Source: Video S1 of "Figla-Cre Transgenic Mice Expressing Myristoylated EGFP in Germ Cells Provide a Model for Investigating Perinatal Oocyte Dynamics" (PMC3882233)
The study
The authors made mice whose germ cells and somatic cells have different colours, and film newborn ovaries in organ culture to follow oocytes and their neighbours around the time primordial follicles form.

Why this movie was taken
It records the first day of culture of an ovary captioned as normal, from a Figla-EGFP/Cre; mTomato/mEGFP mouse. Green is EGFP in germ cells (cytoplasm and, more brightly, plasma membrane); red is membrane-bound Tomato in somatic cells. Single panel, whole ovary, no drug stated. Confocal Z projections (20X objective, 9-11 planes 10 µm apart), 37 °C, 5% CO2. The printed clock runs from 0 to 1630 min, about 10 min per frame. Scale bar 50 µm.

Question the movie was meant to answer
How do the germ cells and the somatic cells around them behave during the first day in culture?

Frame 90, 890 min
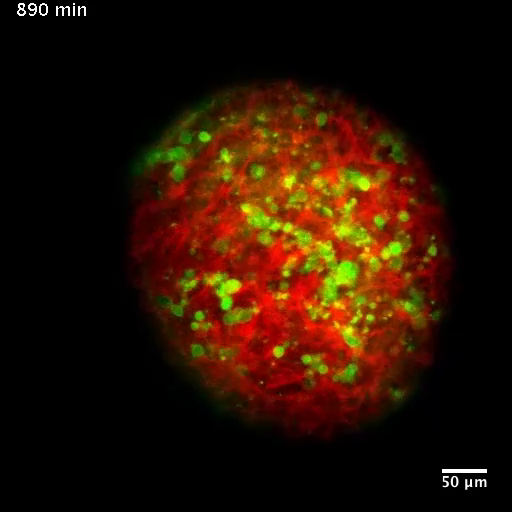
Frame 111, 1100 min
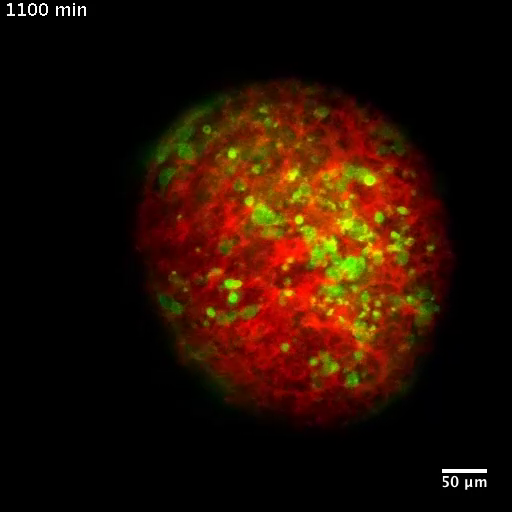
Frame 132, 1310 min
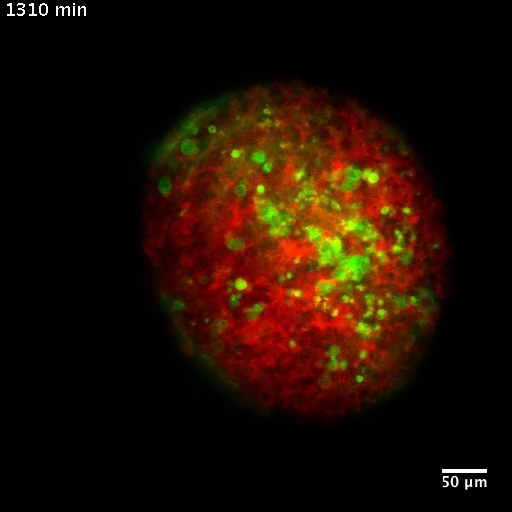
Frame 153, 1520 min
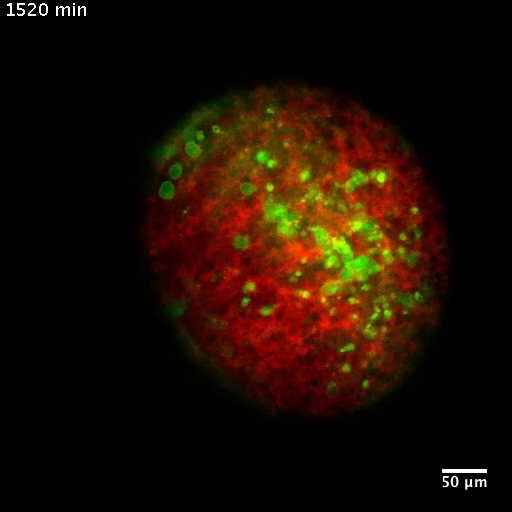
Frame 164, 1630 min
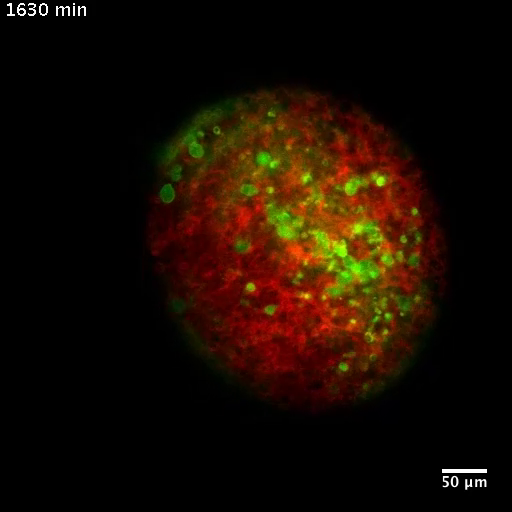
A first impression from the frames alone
A compact, bright oocyte body persists for hours, then collapses within about 30 min; a mobile somatic cell is beside it in the companion series. Seen: the body is smooth and bright through 1440 min, and by 1490 min only an irregular remnant is left while nearby bodies persist. My earlier notes place the collapse at 1450-1480 min and report a marked mobile somatic cell against it in Video S4. Inference: a roaming phagocyte may open or engulf an oocyte that is already committed to die, so clearance rather than commitment would set the moment of loss. Contact could also be the killing step, or coincidental. Video S1 alone does not resolve the somatic cell.

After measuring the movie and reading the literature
A dying egg cell body breaks up quickly
In a cultured newborn mouse ovary, one compact bright egg-cell body stays round for about three hours, then breaks up and loses about 40% of its green signal within 30 minutes while a roaming somatic cell, which the authors marked themselves, is beside it; whether that cell has anything to do with the break-up could not be shown.

Newborn mouse ovaries lose most of their oocytes within days. The first reader noticed one compact, bright oocyte body that lasted for hours and then collapsed, and proposed that a roaming phagocyte sets the moment of loss.

The collapse is real, for one body. About 12 um across, it stays compact and bright for about 190 min (frames 127-146), then between 1450 and 1480 min becomes irregular and loses about 39% of its green signal. It does not vanish: a remnant lasts to the end. Drift, splicing and bleaching do not explain this. Two neighbours keep their signal, but a small body just below dims at the same moment, so a local disturbance of both is possible.

The 'companion series' is not a second ovary. Video S4 matches the last 91 frames of the main movie, frame n to n+73, with no shift. The authors' white arrowhead therefore follows a cell to this very body, 50 min before break-up, and away again. It also means there is no independent repeat. As S4 is captioned Figla null, the main movie is very probably Figla null and the S1 and S3 files swapped (inference).

The role of the cell is where the evidence fails. A second marked cell is at another body when that is lost, making 2 of 4 marked cells. But 10 of 15 abrupt losses have no marked cell within 45 px, and about 10 of 12 close visits bring no quick loss. Losses looked enriched near marked cells at one setting (5 of 15 within 25 px, p 0.013), but shifting the tracks in time gave p below 0.05 in only 1 of 10 settings, and the authors chose the cells. Engulfment and true contact are not resolved, and there is no death marker or phagocyte removal here.

The best reading is late break-up of an already dying oocyte, perhaps with help from a clearing cell (about 50%); autonomous break-up with a bystander is nearly as likely (about 40%). Killing by contact is unlikely, though the Csf1op/op test against it is weak because macrophages were only modestly reduced.

The paper already holds this idea: it marks this cell in S4, shows a similar case in Fig 6A and engulfed oocytes in Fig 6C, and concludes that such cells clear detritus. Only the timing of one body is new. Quick clearance by migrating macrophages is known in fly embryos, and engulfment that completes a stalled death in C. elegans; neither was tested here.

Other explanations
1. Autonomous late fragmentation, the cell being a coincidental or attracted neighbour (about 40%). For: proximity test not robust; 10 of 15 losses have no marked cell near and 10 of 12 close visits no quick loss; a body just below in the same cluster lost its compact form around S4 frames 45-46 with no marked cell on it. Against: 2 of 4 marked cells are present at a loss.
2. Local depth change or out-of-plane movement (about 6%). For: planes 10 um apart, the small body below dims too. Against: shape turns irregular, signal never recovers, other neighbours steady, no drift.
3. The contact kills a living oocyte (about 4%). Against: compact and bright for at least 3 h first; in Csf1op/op mice oocyte loss was unchanged, though macrophages were only modestly reduced, so that test is weak. Pan-caspase inhibition preserves Figla null oocytes, which favours death from within but does not exclude help by a phagocyte.
4. Bleaching or display change: rejected, whole-field green flat across the event.

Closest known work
PMC3882233 (source, opened) is the nearest: same event, same cell, same clearance reading. Left as new: only the timing of one body (about 190 min plateau, about 39% loss in 30 min) and the finding that S4 is part of the main recording.
PMC12796176 (opened at matched passages): live imaging of mouse ovaries; sacrificed oocytes break into debris taken up by surviving oocytes. Same: break-up seen live. Differs: the eater is another oocyte.
PMC6965193 (opened at matched passages): fewer macrophages in fetal ovaries that escape oocyte attrition; static, no contact timing.
PMC7612538 (opened at matched passages): fly embryo macrophages migrate to apoptotic cells, recruit and take up in about 5-7 min, maximal acidification about 25 min, sometimes several per fragmenting corpse. Same kind of clearance, different organism.
PMC4867531 (opened at matched passages): 'assisted suicide' in C. elegans, where engulfment completes a stalled death; shown by genetics, not here.
PMC9205596 and PMC6613820 (search abstracts only, not opened): phagocytes killing germline cells in Drosophila.

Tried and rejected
- Proximity enrichment as support: checks gave 9 of 199 body-time points within 25 px against 22 of 2,153 farther away, binomial p 0.006. The time-shift test over thresholds and distances did not hold it up, so I no longer lean on it.
- S4 as an independent repeat: rejected, same recording.
- Red enrichment as a sign of engulfment: none found.
- First long-track survey: mixes true loss with detection failure and missed the target's break-up; not used. The 30-min survey does recover the target (0.62 at frame 146).
- S2 and S3 surveys: S2 has 1 event, unvalidated there; S3 invalid because of drift. The square in S2 was viewed: no single compact-body collapse picked out.
- Bleaching, drift, splicing: rejected.

